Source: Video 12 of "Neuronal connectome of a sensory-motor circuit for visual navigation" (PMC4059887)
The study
The authors use serial-section electron microscopy to trace the neurons linking the four eyes to muscles and ciliary bands in the larva of the marine annelid Platynereis dumerilii, and test the circuit with eye ablation, behaviour and light stimulation.

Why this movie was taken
To look at the dorsal longitudinal muscles, which run along the trunk, while the eyes are stimulated. A 3-day-old larva, injected as an egg with GCaMP6 RNA (ubiquitous calcium sensor, brighter when calcium rises), is held between slide and coverslip, dorsally oriented, with the eyes visible. The right eyes are repeatedly stimulated with a 488 nm laser inside the circle. Stimulation periods show as a brighter overall DIC signal. Panels carry no labels; they appear to be DIC (left), GCaMP6 in grey (middle) and an overlay with GCaMP6 in cyan (right). Confocal microscope, 0.57 s between frames, 80 frames (about 45 s). Scale bar 50 µm.

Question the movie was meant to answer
Does calcium change in the dorsal longitudinal muscles when the eyes on one side are illuminated, and if so, where and when?

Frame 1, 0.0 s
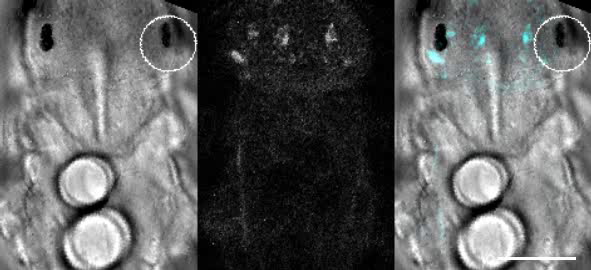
The larva steers with a short sensory-motor pathway. Rhabdomeric photoreceptors in its pigment-cup eyes detect light, brain interneurons compare the left and right sides, and motoneurons drive longitudinal trunk muscles. Shortening on one flank bends the body and, in a free larva, turns it toward or away from light. Here the slide prevents swimming and only the right eyes are stimulated, so the experiment asks whether a one-sided visual input produces a one-sided muscle command. Because neural or depolarising drive raises calcium before and during contraction, GCaMP6 can report muscle activation even if the held body barely moves.

In this dorsal view, dark shading pigment marks the eyes on both sides of the head, the right ones inside the circle. The large refractile spheres in the trunk are probably lipid droplets of the yolky midgut.

The muscles appear close to rest: the trunk is straight and GCaMP6 is dim. A faint longitudinal strand, probably dorsal muscle, is visible along the left flank, with an even weaker trace on the right. That difference could reflect low calcium activity, muscle depth or uneven sensor expression. Several head cells are brighter, probably active neurons or strong expressers. One frame cannot establish whether stimulation is on, so this serves as a provisional baseline.

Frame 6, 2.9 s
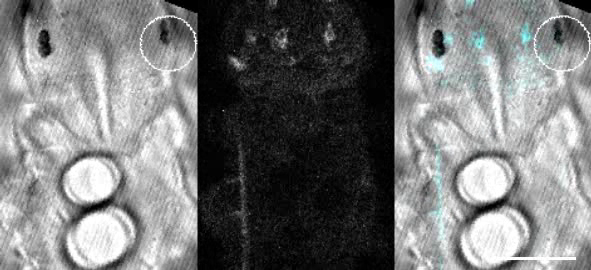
The stimulated right eyes appear to have triggered a contraction of the opposite, left dorsal longitudinal muscle. Before the light the larva is still settling: the left eye creeps about 1 µm forward and the faint trace in the left muscle weakens, as if an earlier contraction were wearing off, while the right muscle shows a faint strand of its own. Stimulation begins partway through the 2.3 s scan, shown by the DIC brightness step. By 2.9 s, GCaMP6 has more than doubled along the visible length of the left muscle, while the right strand fades. The body bends at the same time: the left eye is drawn about 5 µm backward, the right eye moves slightly forward, the head midline tilts and the trunk bows to the right, making the left flank concave.

The response takes at most about one frame, fast enough for synaptic drive from motoneurons to the muscle. Calcium entry along the muscle probably drives the shortening, although movement into focus could add to the signal. A crossed command fits this pattern, and in a free larva this bend would turn the head away from the lit side. The fading on the right could mean that weak tone there is withdrawn, or only that the bend carries that muscle out of focus. The head cells show no clear matching rise, so the intervening neurons remain inferred.

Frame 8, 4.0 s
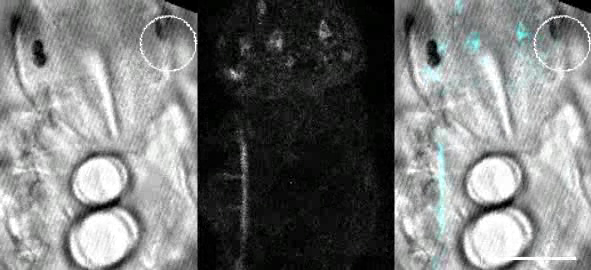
The left dorsal longitudinal muscle is still being driven and its contraction is deepening, so the response is more than a brief twitch at stimulus onset. GCaMP6 becomes brighter along the strand by 3.4 s and stays high at 4.0 s, while no comparable activation appears on the right. Repeated motoneuron input probably keeps calcium elevated, though slow sensor decay could smooth separate pulses, and thickening or a focus shift could add brightness.

The shortening pulls the head further toward the left flank. The left eye moves backward and outward, the right eye swings forward, and tissue at the left head-trunk junction is squeezed together as the mid-trunk bows right. Fine side strands running outward from the muscle also become clearer, perhaps oblique or parapodial fibres recruited with it.

The bend carries the right eye toward the edge of the fixed stimulus circle, which could change its illumination. Head-cell signals mostly move with the tissue, so the neural relay remains unresolved.

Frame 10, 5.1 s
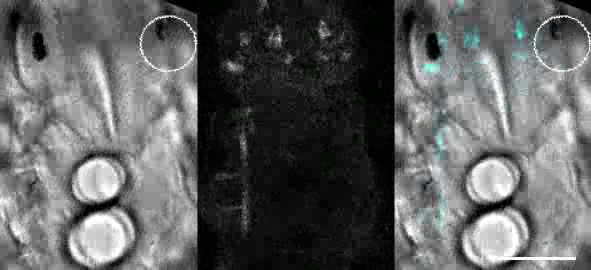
The left dorsal longitudinal muscle is losing its drive and starting to relax as the right-eye stimulus ends. DIC brightness steps down partway through the 4.6 s scan, so the stimulus lasted about 2.3 s. GCaMP6 along the left muscle is about a quarter lower at 4.6 s and clearly weaker at 5.1 s, yet still above the baseline, which fits calcium clearance plus slow sensor decay. The dim stretch at mid-length may be uneven decay, focus loss or compression.

The left side of the head swings forward about 4 µm, carrying its eye and nearby cells, while the right side barely moves. Most of this happens by 4.6 s, apparently just before the light goes off, so drive may have weakened during stimulation, perhaps through adaptation or the right eye leaving the beam. The trunk stays bowed and the head bent outward while calcium has already fallen by more than half, so tension probably lags calcium here.

The lateral strands persist while the main muscle fades, suggesting separate fibres with different kinetics or a focus shift. The right muscle remains dim, with no rebound at light-off.

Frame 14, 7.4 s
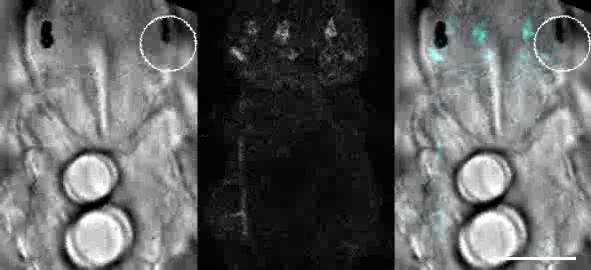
The left dorsal longitudinal muscle is letting go and the body is springing back toward straight in the dark. Most of the recoil comes in one step, between 5.1 and 5.7 s: the left eye moves about 5 µm forward and 4 µm inward, the gut droplets shift back toward the left, and the head midline begins to realign. Slower creep follows. The right muscle shows no calcium rise, so the straightening is probably passive, driven by elastic body wall and internal pressure, rather than by an antagonist.

The largest fall in GCaMP6 had already happened by 5.1 s, one scan before this recoil, which supports the idea that tension lags calcium. The remaining third or so of the rise then drains slowly along the left muscle to near baseline by 7.4 s anteriorly, while the posterior part is slower. That tail may be residual calcium, slow sensor decay or both, and it runs roughly alongside the slow end of the straightening. One posterior side strand outlasts the main muscle, supporting separate fibres.

Recoil also brings the right eye further into the stimulus circle. Some head cells look clearer, but returning focus could explain that.

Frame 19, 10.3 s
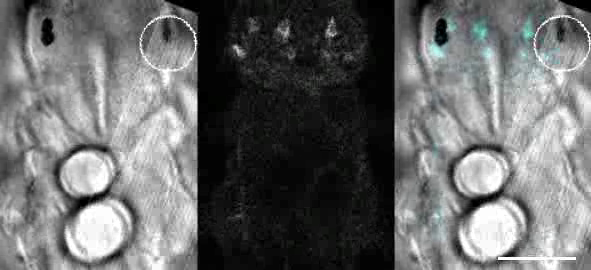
The left dorsal longitudinal muscle returns to rest in the dark, and a second light stimulus then reaches a relaxed larva. GCaMP6 along the muscle sinks gradually from 7.4 s to just a faint trace by 9.7 s, most persistent where the posterior side strand joins it, as expected if pumps clear the remaining calcium while the sensor slowly releases it.

Two things happen without light. From about 8 s a faint strand reappears along the right muscle, too weak and too late to explain the recoil; it is probably low resting tone or the muscle settling back into focus. Both gut droplets also slide about 3.5 µm forward between 8.0 and 9.7 s, while the right body wall barely moves. This begins abruptly after the bend has nearly gone, so it is a separate movement of the midgut contents rather than the end of the recoil, perhaps driven by a pressure change in the body. The left eye edges only about 1 µm forward.

DIC brightens at 10.3 s, marking new stimulation after more than 5 s of dark, yet no new bend has begun. The light came on after the left muscle had been scanned, so its dimness here says nothing about the delay. Head cells show no clear response either.

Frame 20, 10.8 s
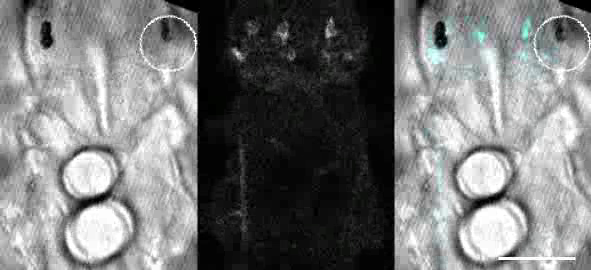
The left dorsal longitudinal muscle answers the second right-eye stimulus, again within about one frame of the DIC brightness step. GCaMP6, nearly gone at 10.3 s, now runs as a thin continuous strand along the visible length of the muscle, while the right muscle shows no comparable rise. A second response on the same side, locked to light after a dark rest, makes a spontaneous twitch unlikely and strengthens the case for a crossed command. It also shows that the pathway has recovered enough to be driven again.

Shortening has just begun. The left eye moves about 2 µm backward and slightly outward, and the anterior gut droplet shifts about 2 µm to the right as the trunk starts to bow. The bend appearing with a still modest signal suggests that the muscle needs little calcium to generate force, or that the sensor lags. Head cells show no clear matching increase, so the relay between eye and muscle remains inferred.

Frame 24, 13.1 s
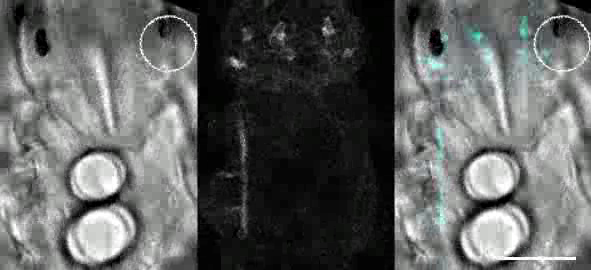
The left dorsal longitudinal muscle builds to a full contraction and holds it, still shortened as the light goes off. GCaMP6 strengthens along the strand at 11.4 s, most clearly in its posterior part, which had been weaker; the anterior part reaches its plateau by 12.0 s, and both stay high through 13.1 s. Shortening builds over the same scans: the left eye moves about 2.5 µm further backward by 11.4 s and another 2 µm, now with an outward swing, by 12.0 s as the gut droplets shift right. The bend then nearly levels off. This fits motoneuron drive accumulating until muscle force balances body-wall stiffness.

DIC is dim again at 13.1 s, so this stimulus also lasted just over 2 s. The muscle's signal outlasts it, which argues against stray stimulation light and fits slow calcium clearance or sensor decay. Unlike the first response, the head has not begun to recoil, so the earlier weakening during light is not a fixed adaptation.

Lateral strands reappear, suggesting repeatable recruitment of side fibres. The right muscle shows no rise, and the faint strand seen there before the light fades during the contraction.

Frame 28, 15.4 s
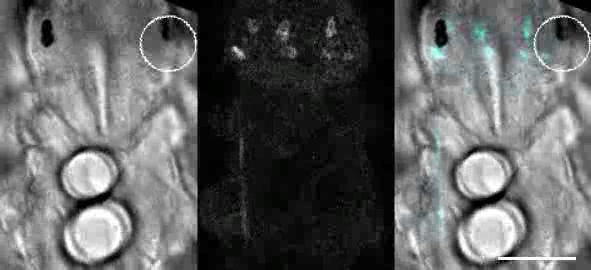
The left dorsal longitudinal muscle relaxes for a second time, and the body springs back in the dark much as it did before. The recoil is mostly one quick step between 13.1 and 13.7 s: the left eye moves about 4 µm forward and 2 to 3 µm inward, and the anterior gut droplet shifts some 3 µm left. Slow creep follows. The right muscle again shows no calcium rise, so stored elastic strain remains the likeliest restoring force.

Here the muscle signal clearly outlasts the force: at 13.7 s about two thirds of the GCaMP6 rise remains when only a third to a half of the bend does, and it fades to a thin trace by 15.4 s. Force probably falls before residual calcium, or the slow sensor, clears. In the first response calcium fell first, so the order varies between trials.

By 15.4 s both gut droplets have also started to slide forward, though the body wall is still, again suggesting a midgut movement separate from the bend.

The side strands fade, becoming indistinct before the main trace is lost. That weakens my suggestion that they relax more slowly; focus could explain the earlier difference. Head cells sharpen as the head returns, so a neural response cannot be separated from refocusing.

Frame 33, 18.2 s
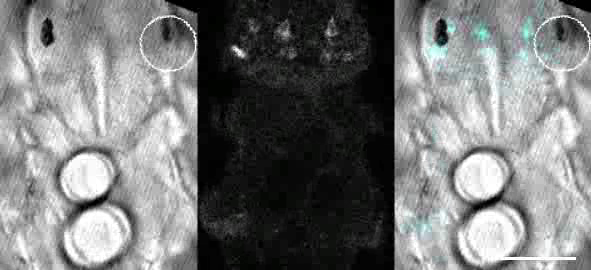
The left dorsal longitudinal muscle completes its return to rest in the dark, and a third light stimulus now reaches a relaxed larva. GCaMP6 along the strand shrinks to faint fragments by 16.5 s and is almost gone by 17.7 s, as calcium is cleared and the sensor unbinds. The head and flanks barely move. The gut droplets finish their forward slide by 16.0 s and then slip about 2.5 µm back by 18.2 s, all in the dark, so this to-and-fro belongs to the midgut or body pressure and not to the visual response.

DIC brightens across the whole 18.2 s scan, about 8 s after the previous onset. The left muscle is scanned with the light already on, yet it has neither brightened nor begun to shorten, so transmission and calcium build-up need some finite time, still less than one scan. The right muscle remains dim.

A diffuse glow strengthens in the posterior flanks from about 16 s, before the light. It is stronger on the left but also appears on the right, while the main muscle fades. It is probably parapodial tissue moving into focus, or spontaneous activity; slide-held larvae are known to twitch different muscle groups spontaneously (PMC9876572). The left head cell beside the eye also brightens gradually in the dark, with no step at light onset.

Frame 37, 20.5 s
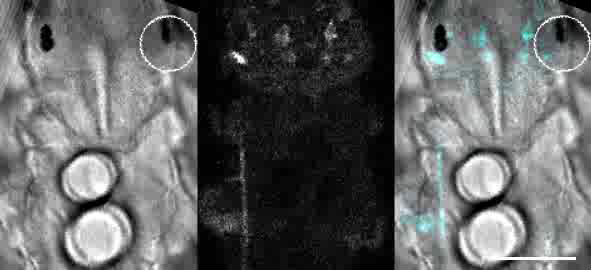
The left dorsal longitudinal muscle answers a third right-eye stimulus, again with no comparable rise on the right, so the crossed muscle response is reproducible. GCaMP6 runs continuously along the left muscle by 18.8 s, one scan after the DIC step, and the muscle is already shortening: the left eye has moved about 2 µm backward. The bend then eases slightly and stalls while the calcium signal keeps climbing, and both are greatest at 20.5 s, when the eye is about 3.5 µm back. DIC is dim again by then, so calcium signal and bend outlast the light, as after the second stimulus.

This bend is weaker, although the calcium signal reaches about the same level as in the second response. The anterior gut droplet ends only 1 to 2 µm to the right and the right eye barely moves. Less force for similar calcium could mean that fewer fibres outside the focal plane are driven, or that the body resists differently; focus makes the calcium comparison uncertain.

A mid-trunk side strand is clear by 19.4 s, supporting recruitment of side fibres, although focus may contribute. The posterior glow predates the light and simply goes on rising, so it is not clearly evoked. The left head cell beside the eye continues its slow rise, but without a light-locked step it leaves the neural relay unresolved.

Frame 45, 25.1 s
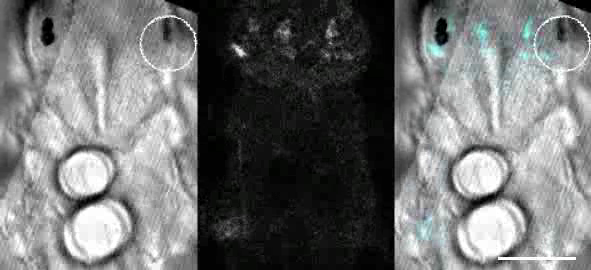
The left dorsal longitudinal muscle relaxes for a third time, and a fourth light stimulus is just reaching a nearly straight larva. The left eye moves forward about 3 to 4 µm, mostly by 22.2 s, while the anterior gut droplet drifts only about 2 µm left. A weaker contraction should store less elastic strain, which fits this smaller, softer recoil. GCaMP6 is still clear along the muscle at 21.1 s but fades to faint fragments by 24.5 s, this time only a little behind the loss of the bend.

From about 22.5 s the gut droplets slide some 3 µm forward again while the head stays put, a further midgut shift in the dark.

The oblique mid-trunk side strand remains visible at 22.2 s and then fades roughly with the main muscle, giving no clear sign of slower relaxation. The posterior glow peaks around 21 to 22 s on the left, after the light has gone, and then shrinks but persists; on the right it fades sooner. It therefore seems only loosely tied to the light, if at all.

DIC brightens partway through the 25.1 s scan, about 7 s after the previous onset. Neither muscle shows a clear calcium rise yet, and no bend has begun, consistent with the usual lag.

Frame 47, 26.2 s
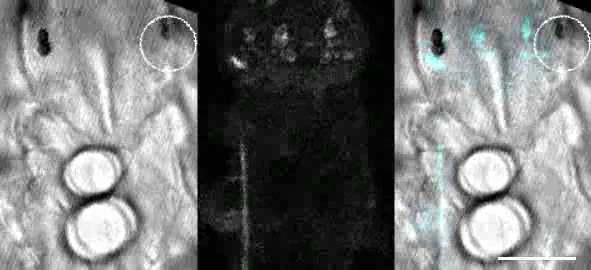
The left dorsal longitudinal muscle answers the fourth right-eye stimulus with a fast, strong contraction, while the right muscle again stays dim. GCaMP6 rises along the visible length of the left strand by 25.7 s and strengthens by 26.2 s, with the light still on. Most of the shortening occurs in the first step: the left eye moves about 4 µm backward, then 2 to 3 µm more, and the anterior gut droplet shifts about 4 to 5 µm right overall. Tissue folds at the left head-trunk junction, and the diffuse posterior flank glow moves forward as the eye moves back, as expected if the flank shortens from both ends.

This bend exceeds the third despite a slightly shorter rest, so progressive fatigue or adaptation now looks unlikely; variable neural drive or light reaching the eye fits better.

A mid-trunk side strand appears in the same scan as the main muscle, weakening the idea of delayed recruitment. Head cells mainly move with the tissue.

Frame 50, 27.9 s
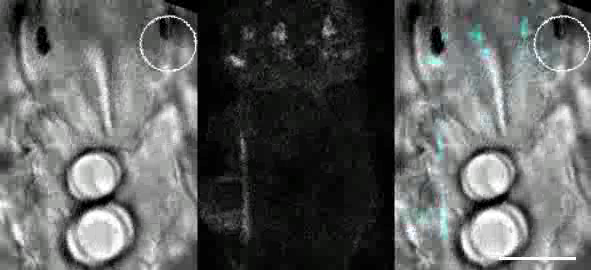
The left dorsal longitudinal muscle finishes its fourth contraction and begins to let go within about one scan of the light ending. While the stimulus is on, the bend deepens: by 26.8 s the left eye has moved about 2 µm further back and the anterior gut droplet about 4 µm to the right. The shortening then levels off. GCaMP6 stays high along the left strand through 27.4 s, as expected if motoneuron input is sustained until force balances body-wall stiffness.

DIC brightness drops partway through the 27.4 s scan, again giving a stimulus of just over 2 s. By 27.9 s the left eye has moved about 3 µm forward and the anterior droplet about 3 µm left, while muscle GCaMP6 weakens, especially posteriorly, though focus may contribute there. This quick release suggests that contraction depends on continuing visual drive, with little sustained activity after light-off. The right muscle remains dim, again favouring elastic recoil.

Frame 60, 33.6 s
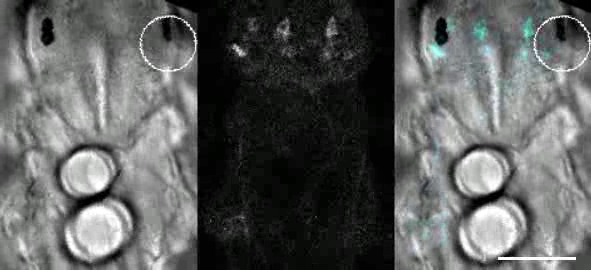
The left dorsal longitudinal muscle returns nearly to rest after its strongest bends, and the flank lengthens again in the dark. The left eye travels about 5 µm forward and 3 µm inward, mostly by 29.6 s, while the anterior gut droplet shifts about 3 to 4 µm left and creeps more slowly toward the end. This larger recoil follows a larger bend, as expected if elastic strain stored in the body wall restores posture. The right muscle stays dim while this happens, so it does not seem to pull against the bend.

GCaMP6 thins along the left strand from 29.1 s and is reduced to faint fragments by 31.9 to 33.6 s, fading roughly in step with the last of the straightening. The posterior flank glow strengthens during the recoil, then weakens alongside the muscle, so a modest evoked component remains possible, though refocusing could also explain it.

Once the larva is straight, from about 32 s, a faint strand returns along the right muscle and the gut droplets slide about 2.5 µm forward, with the light still off. Both also appeared together late in the first dark rest. The right strand probably reflects weak, spontaneous tone, or a focus change that comes with the shift of the midgut.

Head cells remain bright without a clear step.

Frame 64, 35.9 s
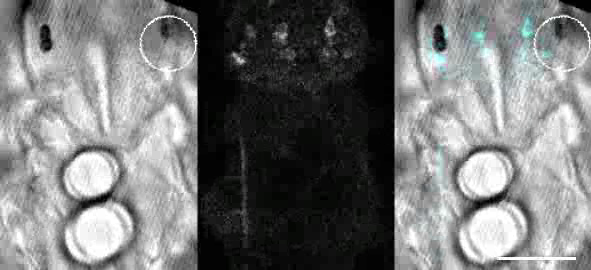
The left dorsal longitudinal muscle answers a fifth right-eye stimulus after the longest dark rest so far, about 8 s, so the crossed pathway is still responsive. The head holds still through 34.8 s while left GCaMP6 stays at a faint trace and a faint strand remains along the right muscle. DIC then brightens partway through the 35.3 s scan, and by 35.9 s a thin, continuous line of calcium signal runs along the left muscle. The right strand weakens over these scans. As at the first two stimuli, weak tone on the lit side may be withdrawn while the opposite muscle is driven, which would sharpen the turn; but the bend could equally take the right muscle out of focus.

Shortening is already under way within that one scan: the left eye moves about 4 µm backward and slightly outward, the anterior gut droplet shifts 2 to 3 µm right, and the head midline tilts. So strong a bend with so modest a signal again suggests that the sensor trails force. A faint mid-trunk side strand may be joining, but the posterior flank glow does not brighten, weakening the idea that it is evoked. Head cells show no clear step.

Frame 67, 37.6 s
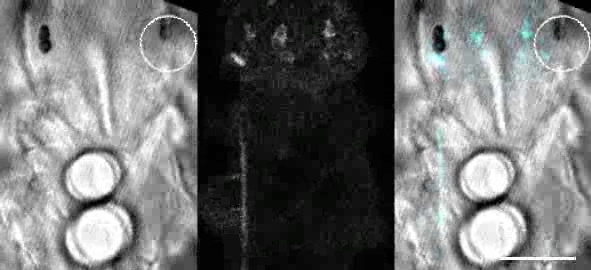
The left dorsal longitudinal muscle reaches its strongest bend early in the fifth response and then eases slightly, although its calcium stays high. GCaMP6 brightens along the strand at 36.5 s, and by 37.1 s it is visible further toward the head and to the posterior edge of the view, as expected if more of the muscle is driven or comes into focus. The anterior gut droplet shifts about 2 to 3 µm right by 36.5 s, then returns most of that distance by 37.1 s with the light still on. Early easing, also seen in the first response, could reflect falling motoneuron drive, or force settling against the stiff body wall.

Two side strands now run outward from the muscle, again suggesting recruited lateral fibres. The right muscle stays dim. Posterior DIC darkens at 37.6 s, probably the light ending during that scan, yet no full recoil has begun. Head cells show no clear light-locked step.

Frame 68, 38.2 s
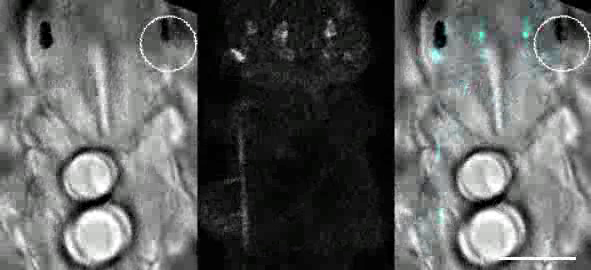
The left dorsal longitudinal muscle begins to let go as the fifth stimulus ends, and the bent flank starts to lengthen. DIC is now uniformly dim, so the light has gone off after just over 2 s, as before. Within this one scan the left eye moves about 3 µm forward, the anterior gut droplet shifts 2 to 3 µm left while the one behind it barely moves, and the head midline swings more upright. The recoil therefore starts mainly in the head and anterior trunk.

GCaMP6 dims along the muscle but remains a continuous trace, again suggesting that force falls before calcium clears or the slow sensor unbinds it. The quick release supports contraction that depends on ongoing visual drive. The right muscle stays dim, so elastic recoil remains the likeliest restoring force.

The mid-trunk side strand and posterior flank glow persist, giving no clear sign yet of separate relaxation. The left head cell beside the eye looks sharper as it moves forward, probably through refocusing rather than a light-off response.

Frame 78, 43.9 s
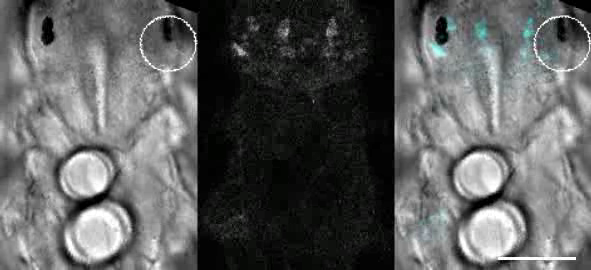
The left dorsal longitudinal muscle returns to rest for the fifth time, and the larva straightens in the dark. The left eye moves another 2 µm or so forward and slightly inward, mostly by 39.3 s, while the anterior gut droplet drifts roughly 1 to 2 µm left. The body then barely moves, as expected once stored elastic strain is spent. The right muscle never brightens to assist, and the faint strand seen there late in the previous dark rest does not return.

GCaMP6 is still clear along the left muscle at 39.3 s, a broken trace by 41.0 s and almost gone by 43.9 s, probably as calcium is cleared and the sensor unbinds. The mid-trunk side strand fades with it. The posterior glow strengthens on both flanks until about 39.3 s, after the light has ended, then weakens, so it may come from separate tissue or focus.

The left head cell beside the eye brightens until about 41 s and then dims, largely alongside this glow and after the head has settled. It may be a slow calcium change or a drift in focus, but without a light-locked rise it does not identify the relay. Across five stimuli, only the muscle opposite the lit eyes responds clearly.

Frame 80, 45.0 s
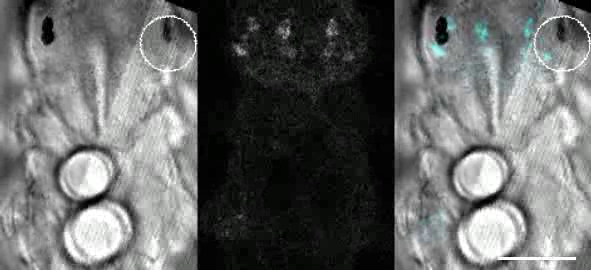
The left dorsal longitudinal muscle is at rest, and a sixth light stimulus is only just reaching the right eyes after about 7 s of dark. The eyes and gut droplets hold their positions from 43.9 to 45.0 s, so the body wall has released its stored strain. GCaMP6 shows no continuous strand on either flank, and the posterior left glow stays weak.

DIC brightens partway through the 45.0 s scan. The absence of contraction fits the lag seen before, as eye-to-muscle transmission and calcium build-up have had less than one scan. One head cell near the right eye looks slightly clearer, but the change is too small to call a response.

The view ends here, so this sixth response is unseen. The five completed trials support a crossed, light-locked command to the left muscle. They cannot identify the neurons carrying it, or show whether left-eye light would drive the right muscle.

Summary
The larva's visual pathway turns light on one side into muscle shortening on the other. Known wiring runs from photoreceptors, whose strongest connection is to cross-wise interneurons (PMC4477197), through further interneurons and motoneurons to trunk muscle; this movie shows only the input and output. Right-eye stimuli began near 2.3, 10.3, 18.2, 25.1 and 35.3 s, each lasting just over 2 s. About one scan later (2.9, 10.8, 18.8, 25.7 and 35.9 s), GCaMP6 rose along the left dorsal longitudinal muscle, the left eye moved backward and the trunk bowed right. In a free larva this bend should turn the head away from the light.

Around or shortly after light-off the flank lengthened, mostly within one or two scans, while GCaMP6 took several seconds to fade. The right muscle showed no activation during recoil, so elasticity probably restored posture. The larva first settled about 3 µm forward of its starting position, so 0.0 s may not have been full rest. The gut droplets also slid 2 to 4 µm forward and back in the dark, independently of the bends. A sixth stimulus began at 45.0 s, but its outcome is unseen.

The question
Yes: calcium rises in the dorsal longitudinal muscle opposite the illuminated eyes, along its visible length, about one scan after onset and into the following dark. Strand signal is low at 10.3 s, clear at 10.8 s, still present at 20.5 s and faint at 33.6 s. All five completed trials agree, and the bend independently confirms contraction. In the companion ventral movie of the same study, the ventral muscle opposite the lit eyes also rises at each of three stimuli while the lit side does not.

On the right, no rise follows the light. A faint strand is visible at about 0 to 2.3, 8 to 10.3 and 32 to 35 s, in the dark, and fades as the left muscle contracts. Motion and focus make amplitudes unreliable. Without left-eye stimulation or eye ablation here, symmetry and the relay neurons remain untested in this larva. The direction is not fixed for the species: other larvae in the study bend to the same side as the lit eyes during positive phototaxis.

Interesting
1. The order of calcium decay and recoil varies. After the second and fifth stimuli most of the head's bend had gone while two thirds or more of the muscle signal remained. After the first, the signal fell before the body sprang back, and after the third and fourth the two declined almost together. Slow sensor unbinding could explain the lingering signal; force could also need more calcium than the residue supplies. I am fairly sure of the variation and not of its cause. Faster indicators with simultaneous length or force measurements would test it.

2. The right muscle may carry weak tone that right-eye light withdraws. Its faint strand fades at three onsets, which would fit reciprocal inhibition and would sharpen the turn. Confidence is low: bending can shift focus, and the strand was already absent before two stimuli. Fast volumetric imaging with a calcium-insensitive reference would test it.

3. Bend size varies, and bending sometimes eases during light. The third bend was weak although its calcium signal matched the second, the fourth was strong despite a slightly shorter rest, and easing appeared near 4.6 and 37.1 s. Simple fatigue fits poorly. Bending may move the right eye within the beam, creating mechanical feedback. An eye-tracking beam, or an immobilised head, would test it.

4. Side strands accompany the main muscle, but a posterior glow does not follow the light. Dorsal oblique parapodial muscles attach at the dorsal longitudinal muscles in this larva (PMC9876572), so the strands may be such fibres recruited with the turn. The glow appears on both flanks and rises in the dark, so it is probably focus or spontaneous activity. Tracing of motoneuron targets would help.

